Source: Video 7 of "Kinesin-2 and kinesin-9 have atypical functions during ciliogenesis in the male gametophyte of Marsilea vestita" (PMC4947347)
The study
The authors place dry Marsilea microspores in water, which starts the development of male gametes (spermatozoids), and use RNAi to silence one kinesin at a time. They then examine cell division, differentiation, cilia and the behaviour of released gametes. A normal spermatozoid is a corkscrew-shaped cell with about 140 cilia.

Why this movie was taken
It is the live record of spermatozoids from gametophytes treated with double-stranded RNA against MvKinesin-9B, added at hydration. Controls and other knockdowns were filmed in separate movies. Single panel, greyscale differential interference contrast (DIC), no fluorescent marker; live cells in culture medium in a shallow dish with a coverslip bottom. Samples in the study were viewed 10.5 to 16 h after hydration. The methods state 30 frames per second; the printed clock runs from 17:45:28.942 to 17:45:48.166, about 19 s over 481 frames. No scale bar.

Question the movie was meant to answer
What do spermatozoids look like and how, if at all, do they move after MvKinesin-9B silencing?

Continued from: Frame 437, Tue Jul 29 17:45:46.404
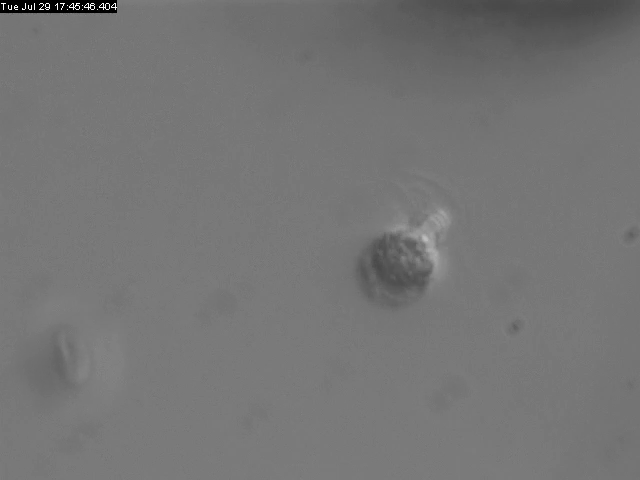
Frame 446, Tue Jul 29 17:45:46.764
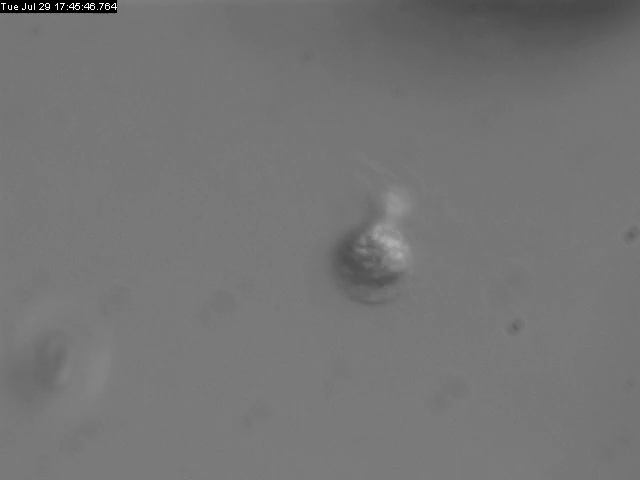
The gamete gets a sharp sideways shove on top of its regular wobble. For about 0.24 s the vesicle creeps less than a fifth of its width one way, then is thrown back by roughly 0.4 of its width within 0.12 s, mostly across the coil axis. This is quicker and larger than the sway of the turns just before. The neighbour drifts steadily throughout and does not reverse, so the throw is better explained by the gamete's own cilia, or by a brief catch on the dish and release, than by flow they share, although the final shove and the drift do point the same way.

The coil swings 25 to 30° toward the side of the shove, mostly as it begins, and loses its gyres while the vesicle's far rim stays readable. The edge body hardly changes, so the cell has probably pitched its coil out of focus. The vesicle's texture passes through nested arcs and back to irregular ridges, so rotation appears to continue.

Before the shove, fine strands, probably cilia, fan from the coil–vesicle junction and arc around the coil; only a fainter, straighter strand remains beyond its tip.

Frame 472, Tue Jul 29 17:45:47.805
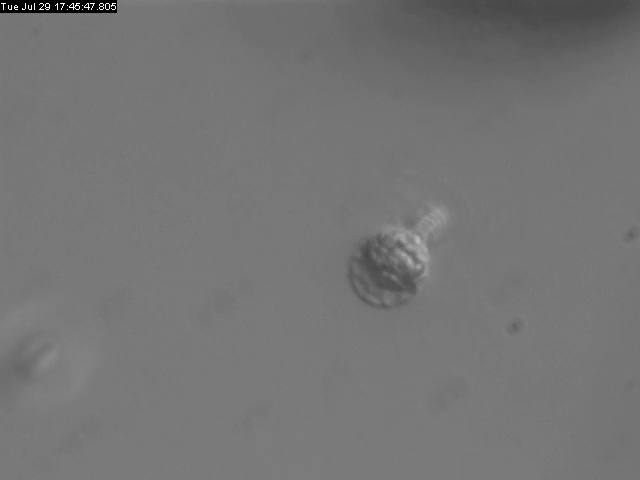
The gamete is thrown further and recovers, and this time the vesicle swings about the coil. In the first 0.16 s the vesicle moves on in the direction of the last shove by about half its width, while the coil's free end barely moves and the coil axis turns about 30°. The vesicle returns almost as far within 0.2 s, lingers for about 0.35 s, then vesicle and coil shift together by a quarter width, oblique to the coil axis. A coil tip that briefly sticks, or is held by its cilia, could make the spinning cell pivot like this; an imbalance among cilia on the coil is the alternative. The neighbour creeps the opposite way during the last shift, again against one shared flow.

The rotation survives the jerk: a face of the vesicle seen just before it comes round again about 0.7 s later. Faint, probably ciliary arcs surround the coil after the recoil and then fade. The close-set gyres return, so the coil survives these shoves. Pale inclusions show inside the far pocket, which is not empty; rolling hides or exposes them.

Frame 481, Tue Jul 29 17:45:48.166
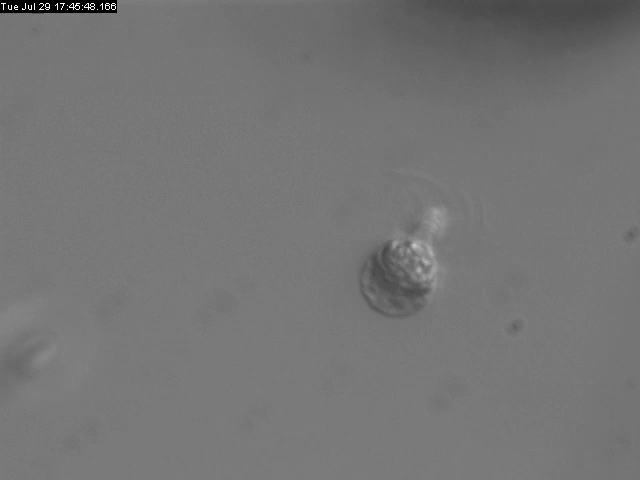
The gamete ends the record still spinning in place. Over about 0.2 s its vesicle shifts by less than a fifth of its width across the coil axis, then hardly moves. The coil's free end stays almost in place, so the axis swings only about 10°. Coil-side ridges give way to rounded granules partly ringed by curved bands while the vesicle rim stays sharp, as the continuing rotation brings another face round.

Nested arcs, probably cilia, spread around the coil's free end and both flanks, reaching nearly a vesicle width from it. Neighbouring arcs run parallel and keep shifting, so bending is probably shared locally, as in cilia that beat in concert to turn the cell.

In this gamete, MvKinesin-9B silencing left a coil, apparently motile cilia and rotation at 1.3 to 1.4 turns per second. The untreated gamete of the same study also spins in place, at 1.4 to 1.5, with its vesicle attached, so no clear motility defect shows here. At 40 ms between frames a subtle change of stroke would be missed, and one cell cannot show how strongly the gene was silenced.

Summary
A Marsilea spermatozoid carries its cilia along a coil, so that their beating turns and drives the cell. This cell, from a gametophyte treated with MvKinesin-9B dsRNA, has that structure: a tight coil with close-set gyres (clear at 31.1–33.6 s and 40.3 s), fine strands that are probably cilia, and an attached vesicle. Whenever it is in focus it spins about its coil axis. The same face of the vesicle returns every 0.70–0.78 s (clearest at 42.8–46.8 s), always in the same order, so it rotates steadily at about 1.3–1.4 turns per second. With each turn it sways and its coil swings to and fro. It holds its place apart from a blurred excursion of more than two vesicle widths and back (37.3–40.0 s) and a sharp sideways throw and recovery (46.6–47.0 s). Over 19 s the vesicle moved only about 1.6 of its widths net. A smooth neighbouring body, probably inert, drifted on a different path, which argues against one uniform flow carrying both. Refocusing obscures some depth changes.

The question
The gamete looks and moves much like the untreated gamete filmed for the same study. That cell has the same stacked gyres, strands in front of the coil and attached vesicle, and it also spins in place, at about 1.4–1.5 turns per second, drifting just over one vesicle width in 15 s. Its caption calls this normal swimming. Staying in place is therefore not a defect. In the MvKinesin-9A movie of the same study, by contrast, cells cross the field erratically. MvKinesin-9B silencing left this cell able to coil, grow cilia and rotate at close to the control rate. Ciliary number, length and ultrastructure cannot be judged, 25 frames per second is probably too slow for single beats, and knockdown is not measured here. One cell per condition cannot exclude a small effect.

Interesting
1. The rotation is nearly as fast as in the control, although kinesin-9 loss impairs motility elsewhere: mouse sperm lacking KIF9 progress poorly with an asymmetric waveform but no obvious ultrastructural defect (PMC7136151). MvKinesin-9B may be dispensable here, MvKinesin-9A may cover for it, or silencing may be incomplete; these are guesses. Double knockdown with a measure of transcript or protein would separate them, and high-speed imaging would show a subtle waveform change.

2. Two displacements do not follow the rotation: the excursion at 37.3–40.0 s, larger than any the control makes in 15 s, and the throw at 46.6–47.0 s, when the vesicle pivots about a nearly fixed coil tip. Flow, brief sticking and a ciliary imbalance remain possible. I am confident of the motion, not of the cause. Tracer beads and non-adhesive dishes in control and knockdown would help.

3. Neighbouring ciliary arcs run parallel (42.2, 48.2 s), so cilia probably bend in concert along the coil. Why this turns the cell without advancing it, here and in the control, is open: vesicle drag, contact with the dish or the stage of maturity could each contribute. Swimming could be compared before and after the vesicle is shed, and away from surfaces.

